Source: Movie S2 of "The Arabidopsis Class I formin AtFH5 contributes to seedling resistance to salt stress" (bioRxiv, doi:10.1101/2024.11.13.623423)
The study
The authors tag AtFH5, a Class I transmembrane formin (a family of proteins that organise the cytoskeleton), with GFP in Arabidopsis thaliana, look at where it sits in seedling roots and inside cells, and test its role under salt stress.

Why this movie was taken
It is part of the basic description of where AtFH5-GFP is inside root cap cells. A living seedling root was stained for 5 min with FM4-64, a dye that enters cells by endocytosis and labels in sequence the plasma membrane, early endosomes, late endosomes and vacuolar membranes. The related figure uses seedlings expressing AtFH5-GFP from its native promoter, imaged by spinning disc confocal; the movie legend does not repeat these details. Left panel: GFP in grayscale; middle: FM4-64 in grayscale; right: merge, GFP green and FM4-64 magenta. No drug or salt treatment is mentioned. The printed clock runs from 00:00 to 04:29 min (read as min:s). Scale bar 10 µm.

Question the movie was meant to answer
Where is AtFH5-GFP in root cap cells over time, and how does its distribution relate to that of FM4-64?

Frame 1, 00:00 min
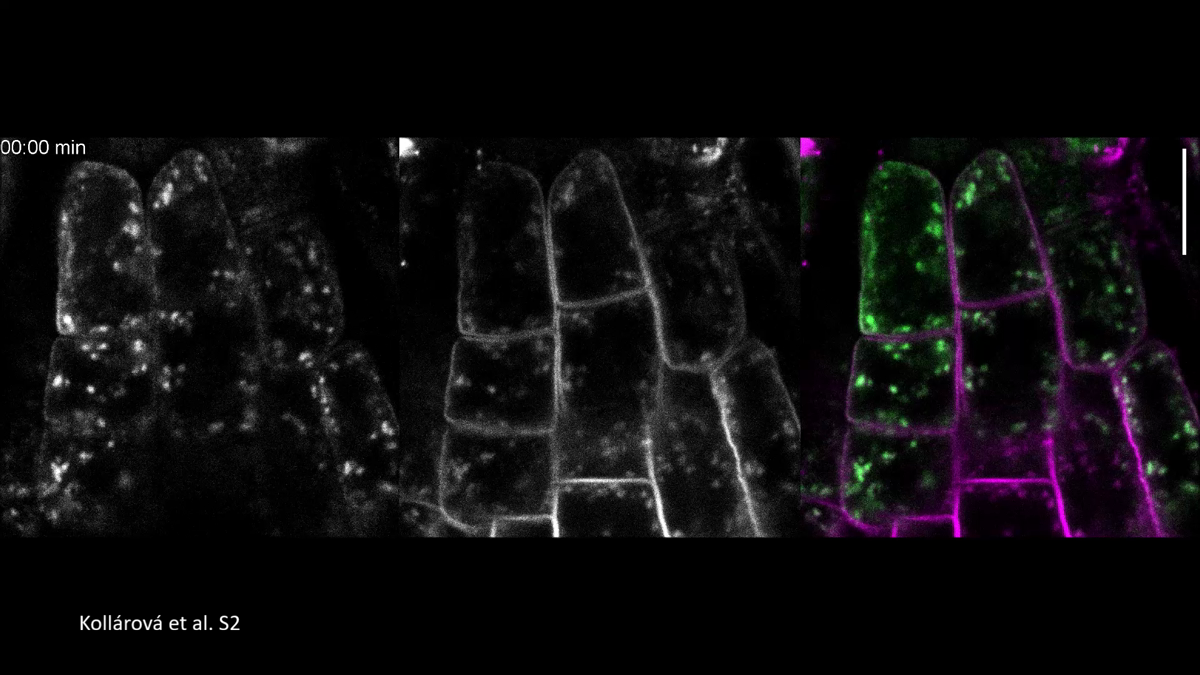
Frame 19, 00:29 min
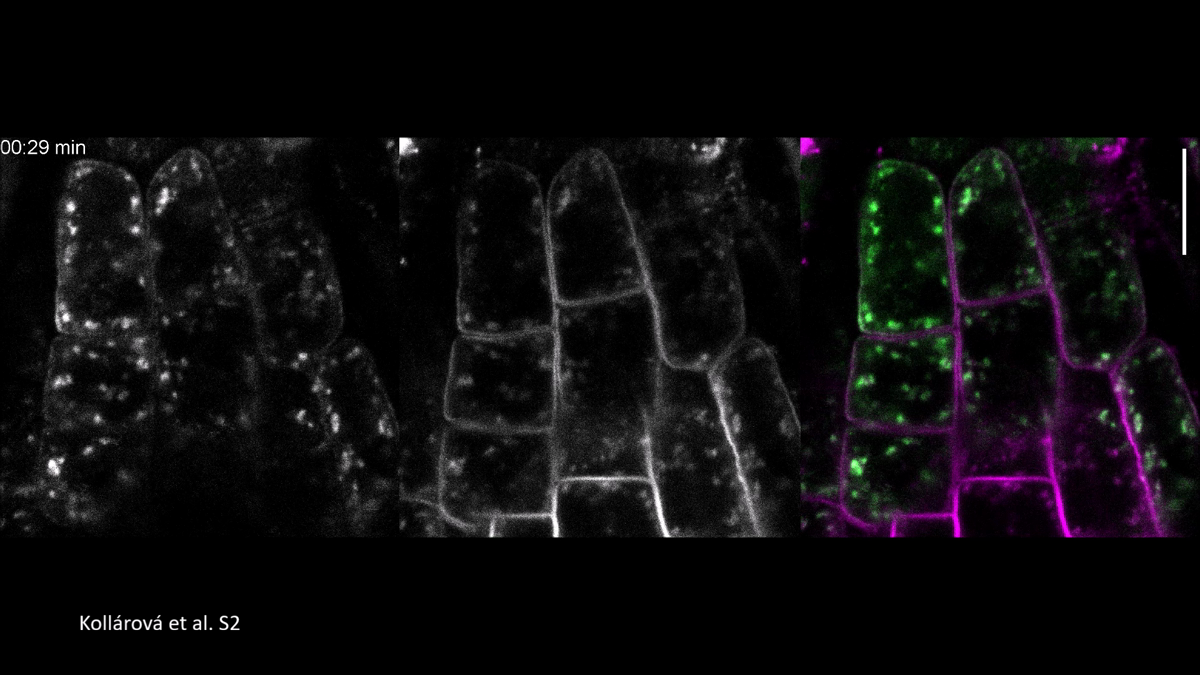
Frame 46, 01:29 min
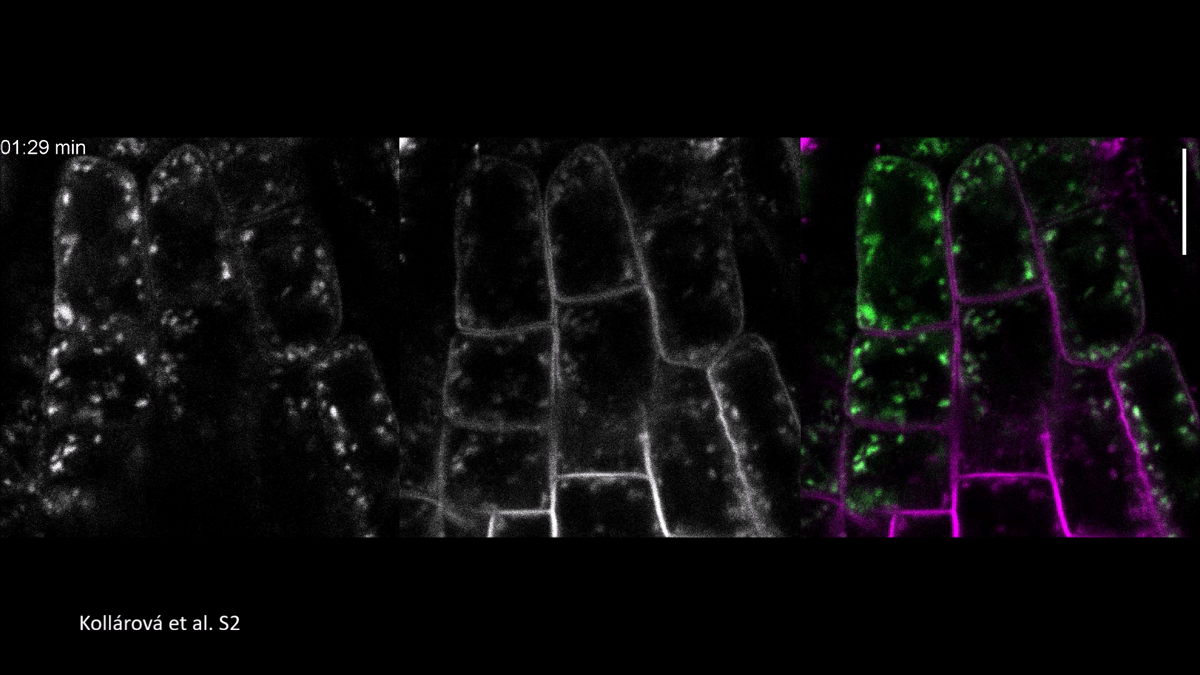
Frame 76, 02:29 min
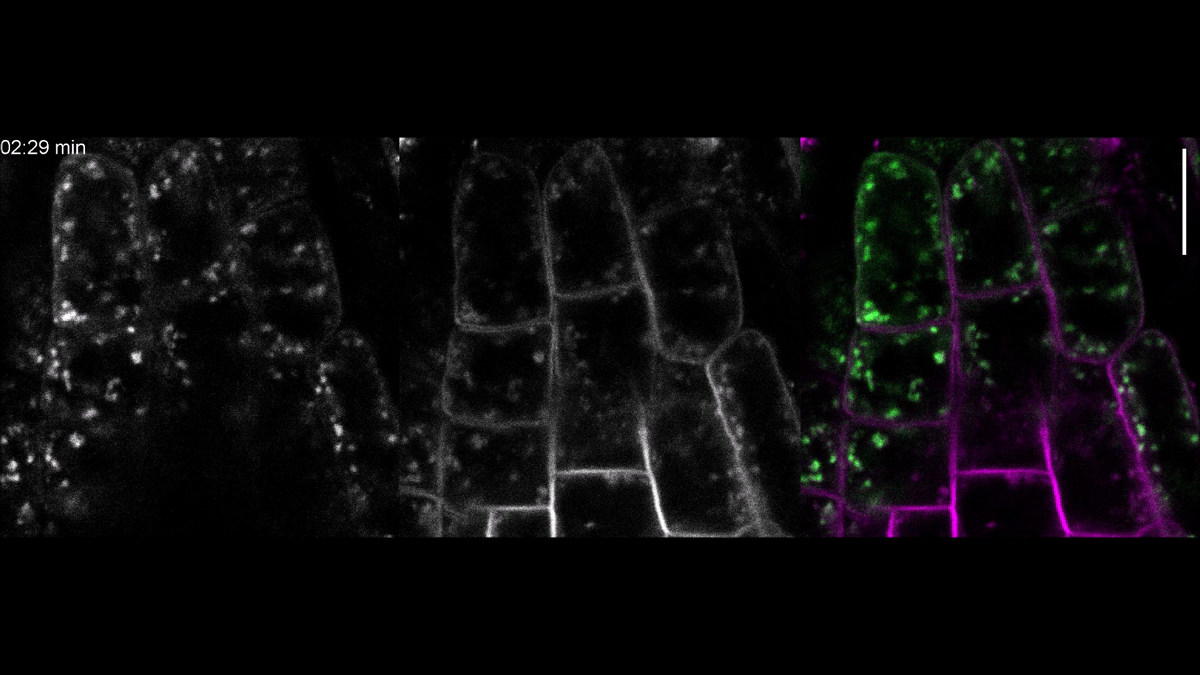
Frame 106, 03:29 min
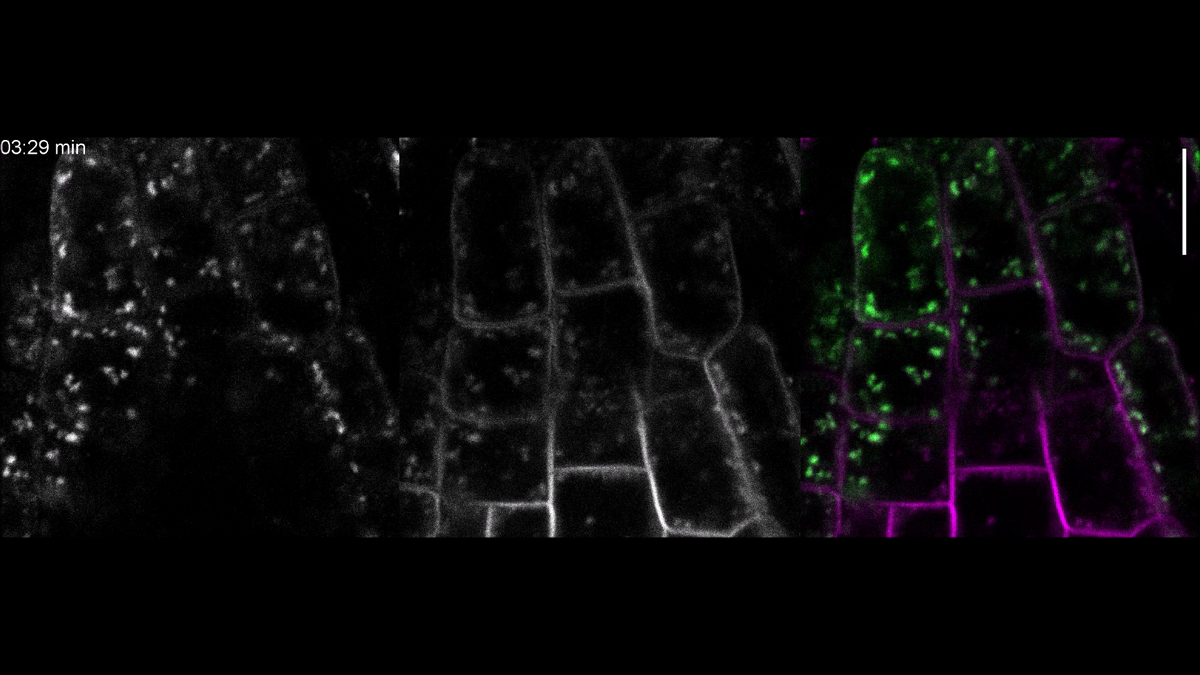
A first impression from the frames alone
Faint AtFH5 outline on the free surface but little on shared, dye-rich walls. A thin AtFH5 outline follows the free outer edges at every time point. Shared walls, where two plasma membranes lie together and FM4-64 is strong, show little or no matching AtFH5. Two apposed membranes should look brighter than one if AtFH5 were uniform, so the pattern is the reverse of a simple geometric effect and bleed-through cannot explain it. If real, it suggests delivery or retention of a membrane-spanning formin at the face where cap cells secrete and are shed. Autofluorescent outer wall or thin cortical cytoplasm remains a serious alternative.

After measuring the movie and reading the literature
Faint formin rim on free root-cap cell faces
In one root, a thin rim of the tagged formin AtFH5 is clearer on outward-facing edges of root-cap cells than on shared walls, but some shared walls have it too, a thin layer of cytoplasm could imitate it, and the paper already describes a weak, uniform signal on the plasma membrane.

The outer edge of a root-cap cell is where it secretes and later lets go, so a membrane-spanning formin held there would matter. The tests that could prove this, a non-polar membrane marker, a cytosolic marker, plasmolysis and photobleaching, are not available. Several measurements also speak against a clean result.

The rim itself is real. It disappears when the measuring line is moved inward, and it is not dye bleed-through. A root without the transgene (fh5-3, Fig. S2A) shows spots but no cell outlines, in one low-resolution projection with unstated display settings.

The asymmetry is only partly confirmed, in one root with ten time points. Averaged over time, 6 of 6 free faces exceed 9 of 9 shared walls in GFP ridge (10.8-30.4 against -3.8 to 8.0). Yet complete separation occurs in 6 of 10 time points, and it is lost if the GFP panel is shifted by -2, -1 or +2 px; the free median stays higher in 10 of 10. A simulated thin slab of cytoplasm with no membrane signal gives a ridge as large as most faces. On a stricter measure 3 of 9 shared walls, all lateral, carry a line like that of most free faces, while 0 of 4 transverse walls carry a clear one. FM4-64 is weak in distal cells and doubled at shared walls, so the GFP/dye contrast exaggerates the difference.

In Movie S1, 3 of 3 isolated cells are rimmed all round without distal excess. Two of 2 transverse edges against dim neighbours are lined, though free edges are brighter, puncta included. After wortmannin, free and shared membranes are both lined.

The source paper already states that AtFH5-GFP has 'a weak uniform distribution on the plasma membrane' of border-like cells, and Fig. 4 shows it. Fig. 2C, with bright distal cups on the outermost columella cells, is the best published hint of a bias. A restricted AtFH5 membrane pool is known at the pollen-tube tip, and even a nominally non-polar protein differs between root-cell faces.

I favour a weak membrane pool not restricted to free faces, plus cortical cytoplasm and unequal expression (0.6, inference). Outer-face enrichment (0.2) and cytoplasm alone (0.17) are not excluded. The rim and unequal wall signal are seen; delivery, retention and any link to shedding are untested.

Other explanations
1. True enrichment at the free face (0.2). For: 6 of 6 free above 9 of 9 shared on the averaged ridge, 0 of 4 transverse walls lined, cups in Fig. 2C. Against: split lost at -2, -1, +2 px and complete in 6 of 10 time points; 3 of 9 shared walls lined; S1 rims and edges.

2. Cortical cytoplasm only (0.17). For: the simulated 4-px slab scores 12.7; rim of the brightest cell declines slowly inward. Against: wall F has a line between dim flanks in 10 of 10 time points, thin line beside a dark lumen, membrane signal after wortmannin. No cytosolic marker.

3. Wall autofluorescence (0.03). Against: the paper does show a root without the transgene, fh5-3 in Fig. S2A, with scattered spots and no cell outlines in the GFP channel, n = 1 projection, low resolution, display settings not stated.

4. FM4-64 bleed-through: rejected.

FM4-64 is also a poor denominator, being weak in distal cells and doubled at shared walls.

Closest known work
Nearest: the source preprint 10.1101/2024.11.13.623423 (opened): same line and cells; reports weak uniform membrane signal. Left as new: only the unproven weaker signal on shared, mainly transverse, walls.

PMC11194305 (opened, passages): AtFH5 restricted at the pollen-tube tip membrane; same protein, different cell.
PMC9232206 (opened, passages): AtFH5 limited to the growing pollen-tube tip; different cell.
PMC6258422 (abstract only): distinct AtFH3 and AtFH5 membrane patterns in pollen tubes.
PMC9245187 (opened, passages): cytosol confined to the cortex in detaching root-cap cells; basis of the cytoplasm rival, no formin.
PMC4950145 (opened, passages): even the supposedly non-polar PIP2-GFP differs about 4/2/1 between transversal, outer and inner faces; a warning on raw face ratios.

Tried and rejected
FM4-64 bleed-through: rejected. Ridge contrast as proof of polarity: rejected; registration test and cytoplasm-slab null both undermine it. My earlier statement that any edge scores positive was too broad: a thick edge aligned with the dye line scores 0.3, and only a thin or offset layer scores high. My earlier statement that no untagged root is shown was wrong: Fig. S2A has fh5-3. Step-plus-line fit: unstable. S1 sectors: cell at (340,205), f90, mis-traced, and f105 (133.5/79.8) may include a neighbour; neither used. S1 profiles: only clear edges used. S4 sectors gave no distal excess in 3 of 3 DMSO cells (30.4/9.7, 30.0/11.7, 16.5/6.9 proximal/distal), but traced radii may reach neighbours, so not relied on. S3 and S5 are N. benthamiana leaf and were not opened. Searches found no direct match.

